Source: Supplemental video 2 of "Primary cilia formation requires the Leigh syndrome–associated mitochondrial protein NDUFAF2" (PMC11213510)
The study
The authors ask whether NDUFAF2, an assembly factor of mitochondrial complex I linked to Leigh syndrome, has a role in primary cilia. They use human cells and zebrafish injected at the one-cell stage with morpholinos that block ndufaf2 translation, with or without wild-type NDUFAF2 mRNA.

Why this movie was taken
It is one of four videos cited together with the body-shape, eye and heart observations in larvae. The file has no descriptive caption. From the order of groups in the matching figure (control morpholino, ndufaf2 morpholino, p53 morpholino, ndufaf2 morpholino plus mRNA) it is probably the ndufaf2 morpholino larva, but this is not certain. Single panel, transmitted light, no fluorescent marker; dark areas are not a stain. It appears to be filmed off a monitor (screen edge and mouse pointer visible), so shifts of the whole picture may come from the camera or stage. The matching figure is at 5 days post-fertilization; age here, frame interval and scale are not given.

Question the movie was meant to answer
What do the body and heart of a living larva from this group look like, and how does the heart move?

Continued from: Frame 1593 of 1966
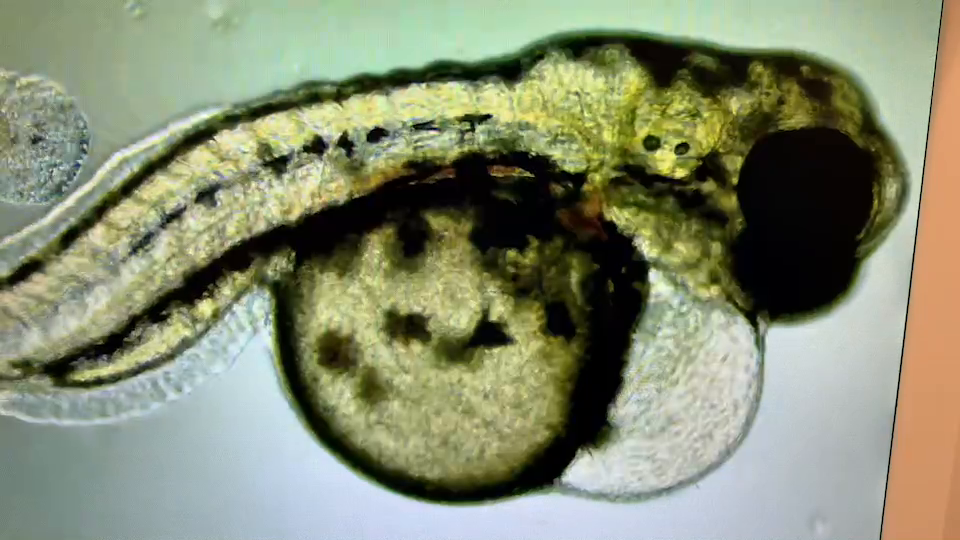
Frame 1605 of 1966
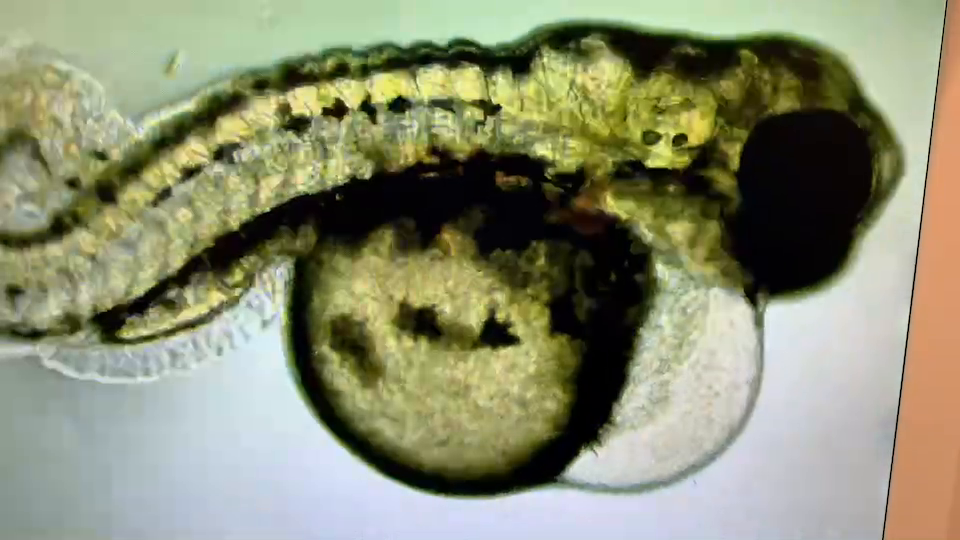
The larva bends its tail again: its posture holds until frame 1597, then by about frame 1601 the hind trunk is a blur sweeping up behind the back. By frame 1605 the tail is sharper but still curled there, so the bend has slowed or is being held. A second contraction so soon after relaxation suggests that motor neurons and muscle can be re-activated, probably using local energy reserves.

Zebrafish trunk muscle mainly bends the body side to side, so an upward sweep in side view probably combines a lateral bend with twisting. The rearranged yolk melanophores and altered blood patches fit such a roll, so they do not show flow. The round body behind the back disappears as the tail sweeps through and shares its fin-like texture, which supports reading it as the larva's own curled tail tip.

The pericardium stays distended. Movement of the whole body masks the heart here, and the interval is much shorter than one beat of its slow rhythm.

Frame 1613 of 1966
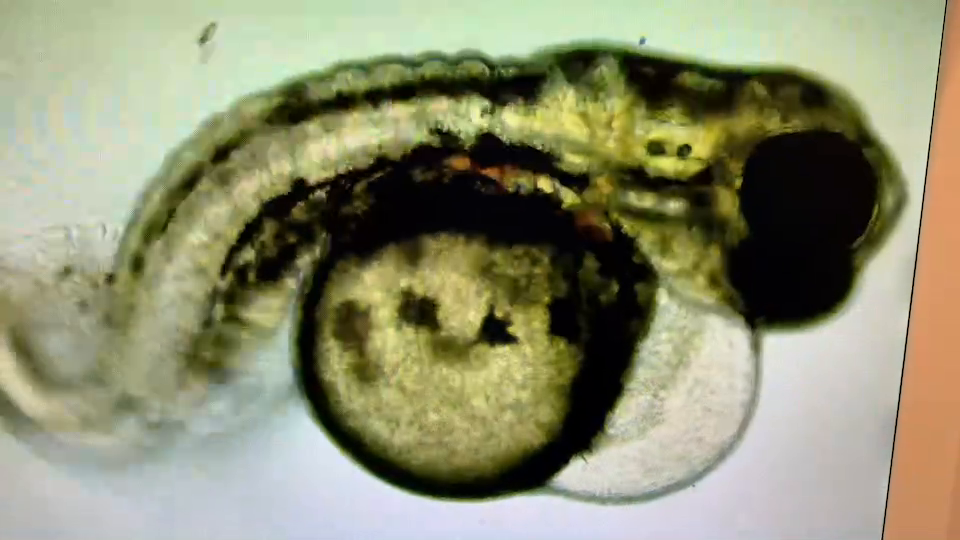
The larva bends its trunk again, this time downward: the hind trunk swings steeply down beside the yolk by frame 1608 while the head barely moves, and by frame 1612 the head has rolled, bringing the other eye's lobe back into view. The bend therefore starts behind the head, and the head roll follows, probably as the stiff body transmits the twist. Back-and-forth bending within so few frames fits alternating activation of left and right trunk muscle by spinal circuits, although recoil after the previous bend could contribute. The tail stays soft even once it slows, so it has probably swung out of the focal plane, as a sideways bend would do.

The former "round body" leaves its place behind the back as the trunk moves, which strengthens its reading as the larva's own curled tail.

The longer reddish streak above the yolk appears with the head roll, so it does not establish flow. The pericardium remains distended, and no heartbeat can be separated from the body movement.

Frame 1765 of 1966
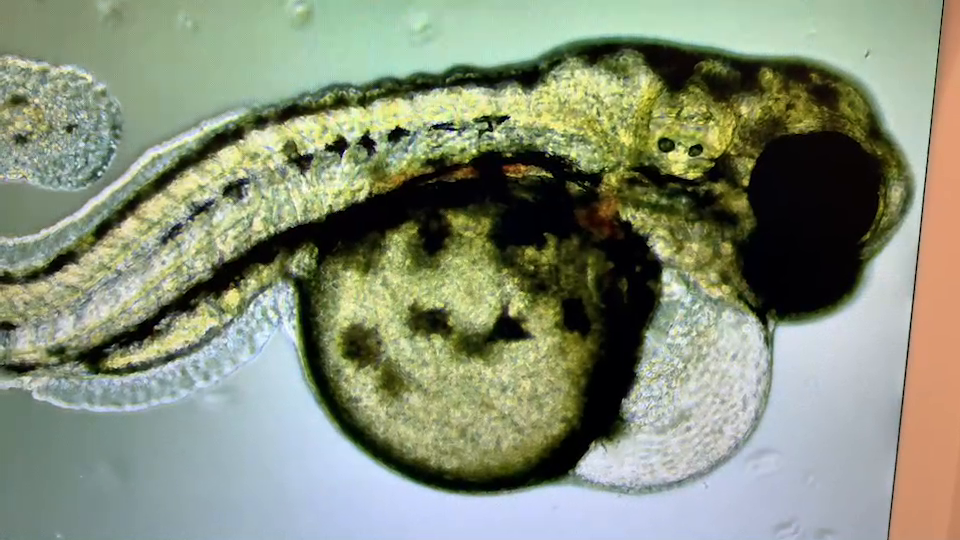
The larva makes further bends before the bout ends. By frame 1617 the hind trunk has already swung back up from its steep bend, with the tail again behind the back through about 1629. It then bends steeply down beside the yolk once more, at 1637–1645, and by about 1657–1681 it has returned to its gentle slope, where it stays. The repeated reversals fit alternating activation of left and right trunk muscle, with recoil of notochord and skin possibly helping the return. Recovery to the same curve again supports a built-in body shape.

The pigmented, fin-textured round body reappears behind the back as the trunk settles. Leaving and returning with posture is strong evidence that it is the larva's own tail, curled up and partly out of view, so the axis is bent more severely than the visible trunk suggests.

Once the body quiets, the heart is seen beating: the grainy strip in front of the yolk contracts near frames 1661 and 1733, the same 72-frame spacing as before the bout. The exertion has therefore neither stopped the heart nor visibly sped it up. A longer orange blood streak shows above the yolk after the body rolls back, then holds steady, without a visible surge at the beats.

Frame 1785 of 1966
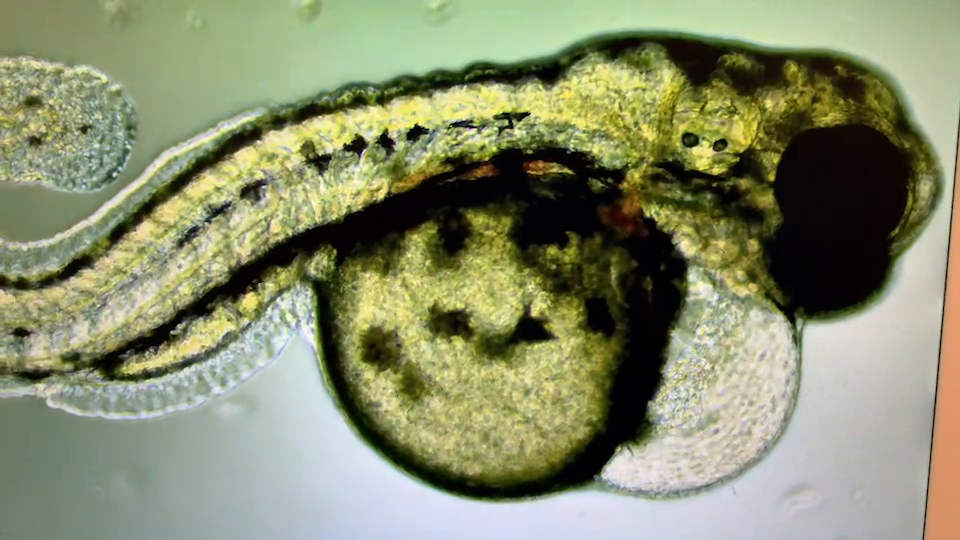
The larva rests after its bout, and its heart is relaxed between beats throughout this short interval. Trunk, yolk melanophores, otoliths and curled tail keep their spacing as the whole view shifts with the camera. The heart last contracted near frame 1733, so by the end it has rested for about 50 frames, still within its usual cycle of roughly 70.

The relaxed heart now gives one of its clearest views: an oval, grainy part lies against the front of the yolk, and a narrower strip runs from it toward the throat. Skin or pigment cells would not shorten rhythmically on their own as this tissue does, so it is probably the heart stretched between its inflow end at the yolk and its outflow end near the throat. The oval may be the atrium and the strip the ventricle or outflow, but no valve or boundary is visible. Both parts are pale and show little blood, while red blood stays at the probable venous entry. Blood held upstream of a slow, poorly filling heart would fit both the pooling and the edema.

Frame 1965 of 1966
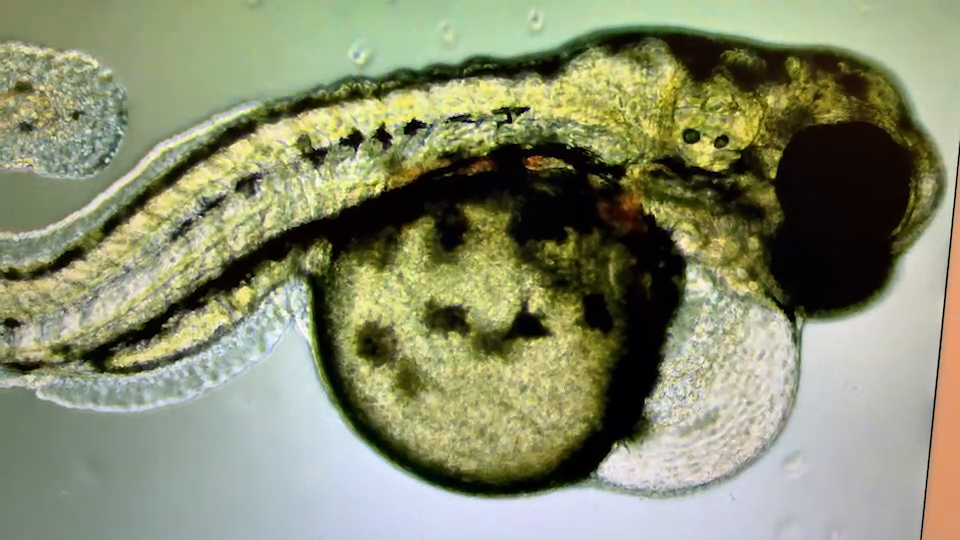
The heart pauses and then resumes its slow rhythm while the larva stays at rest. After the beat near frame 1733 the grainy strip keeps its shape until a contraction near 1849, a gap of about 116 frames, and the next beat follows near 1921, back to 72. The long gap is the only one of its kind seen with the body at rest. It could reflect a skipped beat, a change in pacemaker rate or an effect of the preceding bout, and one occurrence cannot tell these apart. The blood above the yolk and at the probable venous entry shows no sustained filling or emptying at these beats. Trunk segments, flank melanophores, otoliths and curled tail keep their spacing as the view shifts.

Overall, the movie shows a living larva whose nerves and muscle can still bend the trunk, with marked pericardial edema, a curved axis, a large yolk and a pale, stretched heart that contracts regularly but rarely. The heart is therefore not arrested; its slow rate and the lack of visible blood movement suggest low output. Impaired complex I could slow or weaken heart muscle, and faulty cilia could disturb heart development or fluid balance, but morpholino toxicity could look similar. This single larva, of uncertain group, cannot separate these causes.

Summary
A zebrafish larva's heart normally receives venous blood arriving over the yolk and pumps it toward the gills and aorta. This larva has fluid distending its pericardium from frame 1 to frame 1965, a large yolk and a curved trunk. Its heart is a pale, grainy band stretched along the front of the yolk toward the throat, and it beats slowly: it contracts within about four frames, recovers over roughly 16 more and then rests. Beats come every 64–80 frames, from about 68 early to 72 later, with one gap of about 116 frames (1733 to 1849). Reddish blood persists above the yolk and at the probable venous entry, without visible surges at the beats; this fits pooling, although steady flow in a full vessel could look alike.

The trunk twitches briefly seven times, near frames 149, 385, 677, 841, 1001, 1173 and 1373. A stronger bout starts near 1573: the tail sweeps up by 1581, returns by 1589, bends again by 1601–1605, swings down by 1609–1613, reverses, bends down again at 1637–1645 and settles by about 1681. Nerve-driven trunk muscle therefore probably still works, and the return to the same curve suggests a built-in body shape. Sac and yolk show no clear growth or shrinkage.

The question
The movie largely answers it. Body shape is clear: frames 1, 769, 1497 and 1965 show pericardial edema, a large rounded yolk, a down-sloping trunk and a tail probably curled behind the back. The heart is visible as the grainy band and beats about once every 70 frames (for example 437, 509, 577, 645). The larvae in the study's other three videos beat about once every 12–15 frames and have straighter trunks, so this heart is roughly five times slower, assuming the same frame rate. At 30 frames per second, which is not given, this would be about 25 beats per minute. Chamber order and blood output are not resolved. Without confirmed group or age, this larva cannot show that NDUFAF2 loss caused these features, or whether through mitochondria or cilia.

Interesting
1. Every visible part of the heart contracts together at the slow rate, with no faster beat in one part. This argues against a fast atrium with blocked conduction and toward a slow pacemaker or general depression of heart muscle. The slow beat is certain; the cause is a guess. Low temperature or anesthesia could also slow it, although the twitches argue against deep anesthesia. Use heart-muscle calcium imaging at controlled temperature.

2. The trunk twitches and bends repeatedly while the heart barely seems to move blood, and the beat keeps its spacing before and just after the bout. Diffused oxygen, glycolysis or stored phosphocreatine could power the muscle. Compare ATP and oxygen use in heart and trunk, and track red cells during evoked swimming.

3. The tail probably curls up behind the back, blurring with the trunk in each twitch, while two separate otoliths persist. In other zebrafish work, cilia motility defects also curve the embryonic body (PMC7240301), whereas two otoliths suggest early ear cilia are largely spared. I am fairly sure it is the tail, unsure of the curl's direction. Image whole larvae from above and the side, with spinal-canal and ear cilia, mRNA rescue and a genetic mutant.

